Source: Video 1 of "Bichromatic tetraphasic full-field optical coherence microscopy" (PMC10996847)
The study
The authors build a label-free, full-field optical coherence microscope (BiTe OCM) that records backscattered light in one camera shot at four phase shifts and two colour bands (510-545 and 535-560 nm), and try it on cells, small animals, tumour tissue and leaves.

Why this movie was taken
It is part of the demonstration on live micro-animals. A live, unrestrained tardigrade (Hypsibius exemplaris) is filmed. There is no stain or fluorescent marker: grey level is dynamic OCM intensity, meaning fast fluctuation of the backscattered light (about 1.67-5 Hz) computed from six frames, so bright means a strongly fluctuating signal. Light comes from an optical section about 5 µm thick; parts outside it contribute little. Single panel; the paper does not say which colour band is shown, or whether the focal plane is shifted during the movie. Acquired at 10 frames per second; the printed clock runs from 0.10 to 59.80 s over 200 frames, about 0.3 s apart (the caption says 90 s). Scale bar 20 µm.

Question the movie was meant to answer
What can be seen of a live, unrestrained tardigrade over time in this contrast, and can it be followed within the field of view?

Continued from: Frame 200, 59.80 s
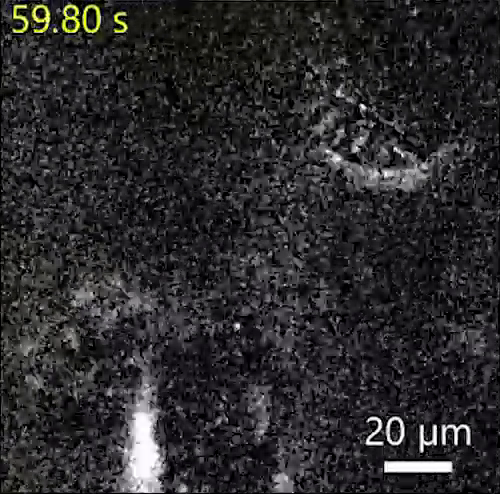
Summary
The tardigrade moves by setting single-cell muscles against a pressurised, fluid-filled body enclosed by flexible cuticle. Without a label, this movie mainly reports the resulting motion: walls fluctuate during strokes and nearly vanish in pauses. From 0.1 to 17.5 s the animal repeatedly bent, curled or rolled, with near-pauses at 10.9, 12.1 and 15.4 s and a strong stroke at 16.3 s that slowed by 16.9 s. It moved in bursts until 22.6 s, mostly left the section by 25.0 s, worked at the field border until about 33 s, then gave only intermittent edge signals. From 46.6 to 47.5 s much of its body probably swung back, and by 48.1 s the motion died down into thin wall arcs. One blunt end crept only about 8 µm while tissue behind it flexed (48.4-50.2 s), then drew back. After another pause at 51.7 s, two rounded parts moved in bursts until 59.8 s, the second lunging about 20 µm at 55.3 s. Refocusing could have added to several of these changes.

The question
The movie answers the question partly. Moving body wall, bends and near-pauses can be seen without a label: a flank at 0.10 s, a fading flank at 16.90 s and thin arcs around a quiet interior at 48.10 s. Moving patches within the outline at 50.5-51.1 s may be gut or storage cells, but no organ, claw or head is securely identified. The animal can be followed only in stretches, because tissue disappears when it stills or leaves the 5 µm section. Not every line is tissue: one straight line kept its place from 15.1 to 38.8 s while the animal moved, so it is probably debris or a surface, and a point reflector held still from 24.7 to 46.3 s. The field was therefore probably not moved sideways to follow the animal over that time, but focus is unrecorded. At 46.60 s even the return was uncertain, and at 59.80 s two separate parts cannot be firmly assigned to one animal. A simultaneous structural image and a focus record would resolve much of this.

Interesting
1. Bursts and near-pauses recur (10.9, 12.1, 15.4, 51.7 s), several quieting most visible parts together. The nervous system may stop many muscles at once. Confidence is moderate for pauses, low for their cause. Whole-body video with muscle calcium imaging, focus fixed, could test this.

2. Motion often passes between regions: one end of a flank moved before the other (17.2-17.5 s), and a blunt end moved little while the trunk flexed (48.4-50.2 s), although it drew back about 10 µm by 50.8 s. Muscle groups may fire in sequence, perhaps around a lightly held end. Confidence is low, since rolling could look alike. Fast volumetric imaging on gripping and smooth surfaces would separate these.

3. Interior patches fluctuated with the flank and faded with it (50.8-51.4 s). Body strokes may stir storage cells, mixing body fluid without a heart. Confidence is low, because folded or tilted tissue could do the same. Labelled storage cells, tracked during strokes and rest, would test it.

